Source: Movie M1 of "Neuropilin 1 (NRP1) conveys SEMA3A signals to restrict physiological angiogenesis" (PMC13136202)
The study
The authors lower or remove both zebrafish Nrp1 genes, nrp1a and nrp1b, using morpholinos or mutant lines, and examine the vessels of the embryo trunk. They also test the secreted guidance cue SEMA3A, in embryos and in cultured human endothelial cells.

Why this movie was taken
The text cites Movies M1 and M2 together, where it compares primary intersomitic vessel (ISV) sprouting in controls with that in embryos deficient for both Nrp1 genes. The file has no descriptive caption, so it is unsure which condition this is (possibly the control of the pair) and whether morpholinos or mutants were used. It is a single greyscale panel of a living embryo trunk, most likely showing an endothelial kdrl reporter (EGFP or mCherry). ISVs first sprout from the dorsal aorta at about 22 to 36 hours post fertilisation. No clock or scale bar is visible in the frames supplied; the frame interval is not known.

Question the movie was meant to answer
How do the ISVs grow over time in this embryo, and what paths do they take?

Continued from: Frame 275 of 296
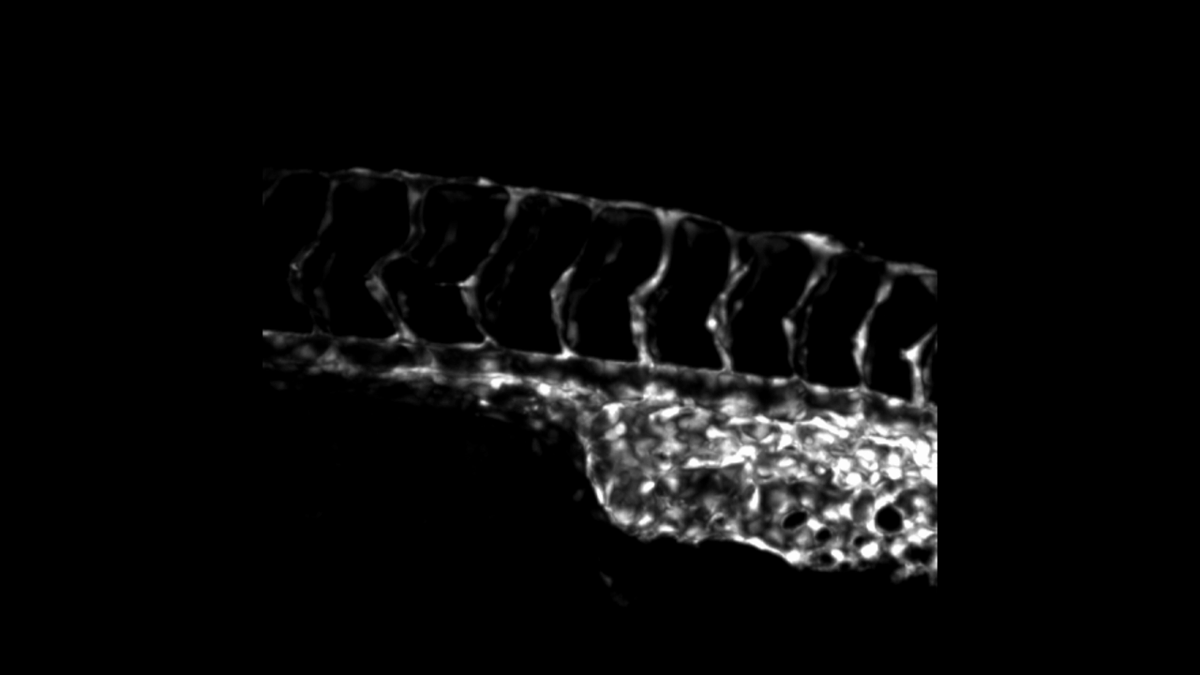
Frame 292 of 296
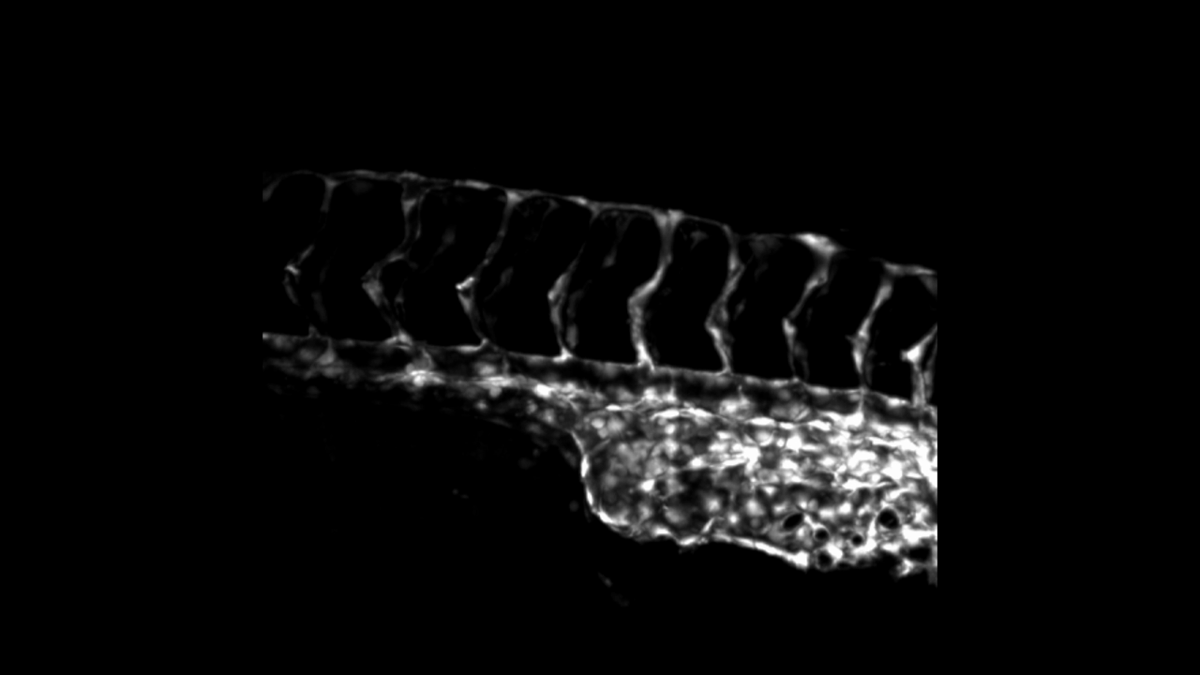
The linked vessels hold their routes while veins probably begin to reach them. Below the ninth ISV, the strand crossing the aorta thickens into a column joining the venous side to the ISV's foot, and wedges still rise beneath the second and third. These fit secondary sprouts from the posterior cardinal vein, though true connection and flow cannot be shown in projection.

In the seventh ISV, the long-compact bright body spreads into the shaft, leaving an intact vessel and no fragments. This argues against a dying cell, leaving slow rounding or a displaced cell body; no daughters are resolved. The fourth ISV's headward process withdraws to a bright point at the bend, as expected of transient filopodial probing. The ninth shows a small new spike. Faint arcs beneath the DLAV probably belong to contralateral vessels shifting into view, not new branches.

Ventrally, the teardrop-shaped cell thins and then disappears, so it may have spread or moved away. The last trace of the head-side gap opens into an oblique strand, and the largest tailward gap shrinks to about half, fitting venous channel consolidation, although slight turning of the embryo may contribute. Single-route ISVs and a complete DLAV contrast with the paper's companion movie, where ISVs stall, branch and cross-link, so this embryo is very likely the control.

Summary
Endothelial cells leave the dorsal aorta as sprouts, climb between somites and link dorsally into the dorsal longitudinal anastomotic vessel (DLAV). In other work, Vegfa drives this growth and somite semaphorins confine its route. No clock is available, so times are frames, and each image is held for four or five frames (69 distinct images).

At frame 1 the ISVs are broadly longest toward the head, but the seventh is already shorter than the eighth. By frame 40 the fourth has overtaken its neighbours and spread dorsal arms, while others stall near the bend. Most resume by frame 78; the seventh follows by frame 117. Tips then elongate along the body axis, and a thin DLAV links the first to ninth ISVs by frame 194. Cells in the eighth and fifth (frames 87 to 95), the ninth (138) and again the fifth (190 to 198) round up and spread back, probably dividing without lasting loss of the vessel. The seventh's Y simplifies, and the third's upper shaft fills by frame 275.

Ventrally, pointed sprouts enclose gaps from about frame 57, probably forming the caudal vein plexus, and compartments merge by frame 292. The aortic interior deepens, but directed flow is unproven. From about frame 250, wedges and a strand rise from the vein toward ISV feet, probably secondary venous sprouts.

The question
The ISVs grow up from the aorta one per segment boundary on the near side, bend partway, pause for different times, then turn along the body axis at a shared dorsal level and join. Frames 1, 40 and 78 show growth and overtaking; 117 to 194 show linking; 232 to 292 show the routes persisting. The only notable route changes are the seventh's temporary Y and short spikes or spurs on the fourth, ninth and tenth, none of which becomes a lasting extra branch within the movie.

The movie answers the question clearly for this embryo. The paper's companion movie shows ISVs that stall midway, branch and join neighbours across segments, with an incomplete DLAV. If that is the embryo deficient for both Nrp1 genes, as the text's pairing suggests, this one is the control, and the contrast points to a role for NRP1 in dorsal extension and in keeping to one route. Neither file has a descriptive caption, one embryo each is shown, and the pair cannot separate loss of VEGF from loss of SEMA3A signalling.

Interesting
1. Neighbouring ISVs pause for different times: the fourth passes neighbours nearer the head, and the seventh, short from the start, falls further behind the eighth. A local checkpoint near the horizontal myoseptum may be released unevenly. The pauses are clear, though dim tips blur some; the cause is a guess. Brighter membrane imaging with somite labels, with and without SEMA3A or PlexinD1, would test it.

2. The seventh ISV contacts two dorsal sites, then strengthens the direct branch while its older arm thins (frames 194 to 232). This suggests selection between competing connections. The change is fairly certain; cell withdrawal is probable. Mosaic labelling with junction and lumen markers, with flow blocked in some embryos, would show how the choice is made.

3. In the ventral plexus, the head-side gap narrows to a slit by frame 194, partly reopens by 232 and collapses by 275, while gaps toward the tail last longer and shrink late. Vein consolidation may proceed from the head side. Confidence is moderate, because projection can hide walls and the embryo turns slightly late on. Three-dimensional imaging with a separate blood-cell reporter and perfused dye, plus BMP inhibition, would test this and whether flow selects channels.

